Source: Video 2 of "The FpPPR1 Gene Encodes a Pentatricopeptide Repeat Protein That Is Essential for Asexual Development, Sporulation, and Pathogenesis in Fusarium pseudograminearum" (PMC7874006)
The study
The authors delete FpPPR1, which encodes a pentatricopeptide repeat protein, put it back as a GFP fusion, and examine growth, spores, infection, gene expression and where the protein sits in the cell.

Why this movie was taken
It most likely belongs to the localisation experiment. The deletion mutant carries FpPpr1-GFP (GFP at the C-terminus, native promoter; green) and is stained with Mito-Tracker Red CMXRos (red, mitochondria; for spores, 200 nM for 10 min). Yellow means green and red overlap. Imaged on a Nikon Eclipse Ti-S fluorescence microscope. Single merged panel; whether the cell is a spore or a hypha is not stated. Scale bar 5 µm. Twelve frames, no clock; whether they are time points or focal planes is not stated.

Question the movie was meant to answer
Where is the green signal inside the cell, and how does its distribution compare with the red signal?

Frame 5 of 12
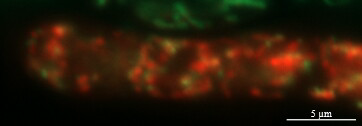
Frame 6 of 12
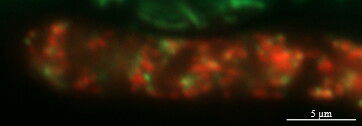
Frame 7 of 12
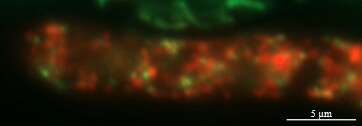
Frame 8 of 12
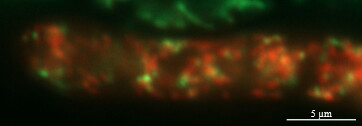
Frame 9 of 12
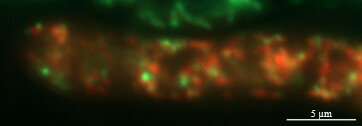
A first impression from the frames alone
A nearly immobile GFP site turns from dye-overlapping to dye-poor in place. Seen: a GFP patch at this border overlaps MitoTracker in frames 5-7, then becomes a compact, strongly GFP-dominated spot in frames 9-12 while hardly changing position, even as surrounding granules rearrange. Inference: a fixed site that loses dye contrast without moving fits one mitochondrion losing potential or dye, or local loss of quenching, better than two unrelated objects passing each other. It could also be a stationary GFP granule left behind by mitochondria, an object entering the vacuole margin (mitophagy), or a shift in focus. CMXRos is partly retained after depolarisation, which makes simple depolarisation an incomplete explanation.

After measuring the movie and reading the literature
Red dye disappears from one still green granule
In one fungal hypha, one nearly still green-tagged granule carries red mitochondrial dye for three frames and then none; separation from a moving red body is the leading guess, but the movie cannot show whether the dye left with another body or was lost in place.

What cannot be settled comes first. Tracing the departing red dye failed: optical flow did not link the spot to the red peaks that appear beside it, and there is no matrix marker, vacuole marker, z-stack or clock. The cause is therefore untested, and this is one event: 1 of 8 long GFP tracks in one hypha.

The sighting itself holds. A green granule at the lower edge of a dark, vacuole-like compartment moves about 0.15 um over frames 5-12. Red stands 28-35 units above its surroundings in frames 5-7 and is level with them from frame 9. Cell red is flat, so general bleaching is excluded.

Part of the 'turning green' is not local: green rises across the field, background included. Relative to the cell, the granule's GFP excess stays at 1.2-1.5, which argues against unquenching.

Separation of a dye-rich from a GFP-rich body is my leading reading, at about 50%. Red falls mostly in one step, frame 7 to 8, while red rises alongside, overlap was intermittent earlier, and losing red after three red frames is no rarer with shifted red (2 of 10) than with real tracks (1 of 4). Against it, a neighbouring gain this large occurs at 13% of random positions and the dye-budget test had no power. A chance crossing of unrelated bodies is also weakened: three red frames occur on 4 of 8 real tracks but 10 of 264 shifted reads, and the full pattern on 2 of 264. Touching bodies or parts of one organelle fit better. The reader's in-place dye loss stays possible, about 20%, though CMXRos largely persists after depolarisation. Axial movement of the granule is also possible: it narrows from 12 to 7.6 px, while other spots do not narrow together.

It does not recur in the other hyphae (0 of 27 and 0 of 7 tracks); the spore has 1 of 34, gradual. One spot in the main movie gains red instead.

The video legend identifies hyphae filmed on a Zeiss for 'a dynamic level of two signals'. The paper already reports incomplete overlap, Figure 4 shows green-only granules, and Figure 3 and the data sheet add nothing. Yeast mitochondrial-derived compartments exclude presequence proteins, so they fit poorly; fungal mitophagy lacks support here. What is new is one granule followed through loss of overlap: low interest.

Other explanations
(1) One mitochondrion losing dye or potential in place, about 20%. For: GFP fixed, red falls to ring level, departure not trackable. Against: CMXRos is largely kept after depolarisation (PMC11083894); 1 of 8 tracks only. Not excluded; needs a potential-independent matrix marker. (2) Fission or segregation of one organelle: inside the 50% above, about 20 of those points; not separable at widefield resolution. (3) Focus or axial movement of one body, about 20%. For: green spot narrows from 12 to 7.6 px. Against a whole-field shift: other GFP spots do not narrow together, some narrow and others widen; no sharpness jump at f7-8. Local axial movement is untested; no z-stack. (4) GFP unquenching, about 2%: no green jump relative to the cell. (5) Mitophagy, about 3%: no vacuole or Atg8 marker, no entry seen. (6) Mitochondrial-derived compartment, about 1%: in yeast these exclude presequence proteins (PMC4889329), and FpPpr1 has a predicted N-terminal signal. (7) Display or bleaching alone: excluded for red (cell red flat), but the global green rise inflates the colour change. Remainder unassigned.

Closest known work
Nearest, opened in passages: PMC7874006 (source), same strain and dye, incomplete overlap reported; what is left is one granule followed as its overlap disappears. PMC4889329 (opened in passages) and its Insight PMC4889324 (opened): yeast mitochondrial-derived compartments near the vacuole; they exclude presequence-imported proteins, so they fit FpPpr1 poorly. PMC9141721 (opened in passages): Mito-GFP reaching CMAC-stained vacuoles in starved Magnaporthe; here no starvation, vacuole dye or entry. PMC6009383 (opened, abstract only): light plus CMXRos causes loss of potential, including in non-irradiated mitochondria; here a single site. PMC11083894 (opened in passages): CMXRos needs potential to enter but is retained. Ten searches found no paper following a PPR-GFP granule through loss of dye overlap; not exhaustive.

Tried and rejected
Cell-wide red bleaching and drift: rejected. GFP unquenching: rejected after dividing by cell-wide green. Red budget in a 14-px disc (102.6, 100.5, 101.3 in f7-9): not used, expected drop 3.2 against ordinary steps with median 4.1. Adjacent red gain: not significant (13% of random pixels). Optical-flow link of the red peaks at x 184, 192, 197: failed at all three settings, so my earlier '0.9 um shift' of one object is withdrawn. Chance crossing of unrelated bodies: weakened by 2 of 264 shifted reads (shifts share the same frames and are not independent). Frame-lag correlation does not separate time points from focal planes. Cannot be run here: matrix marker, vacuole or Atg8 marker, z-stack, timing.

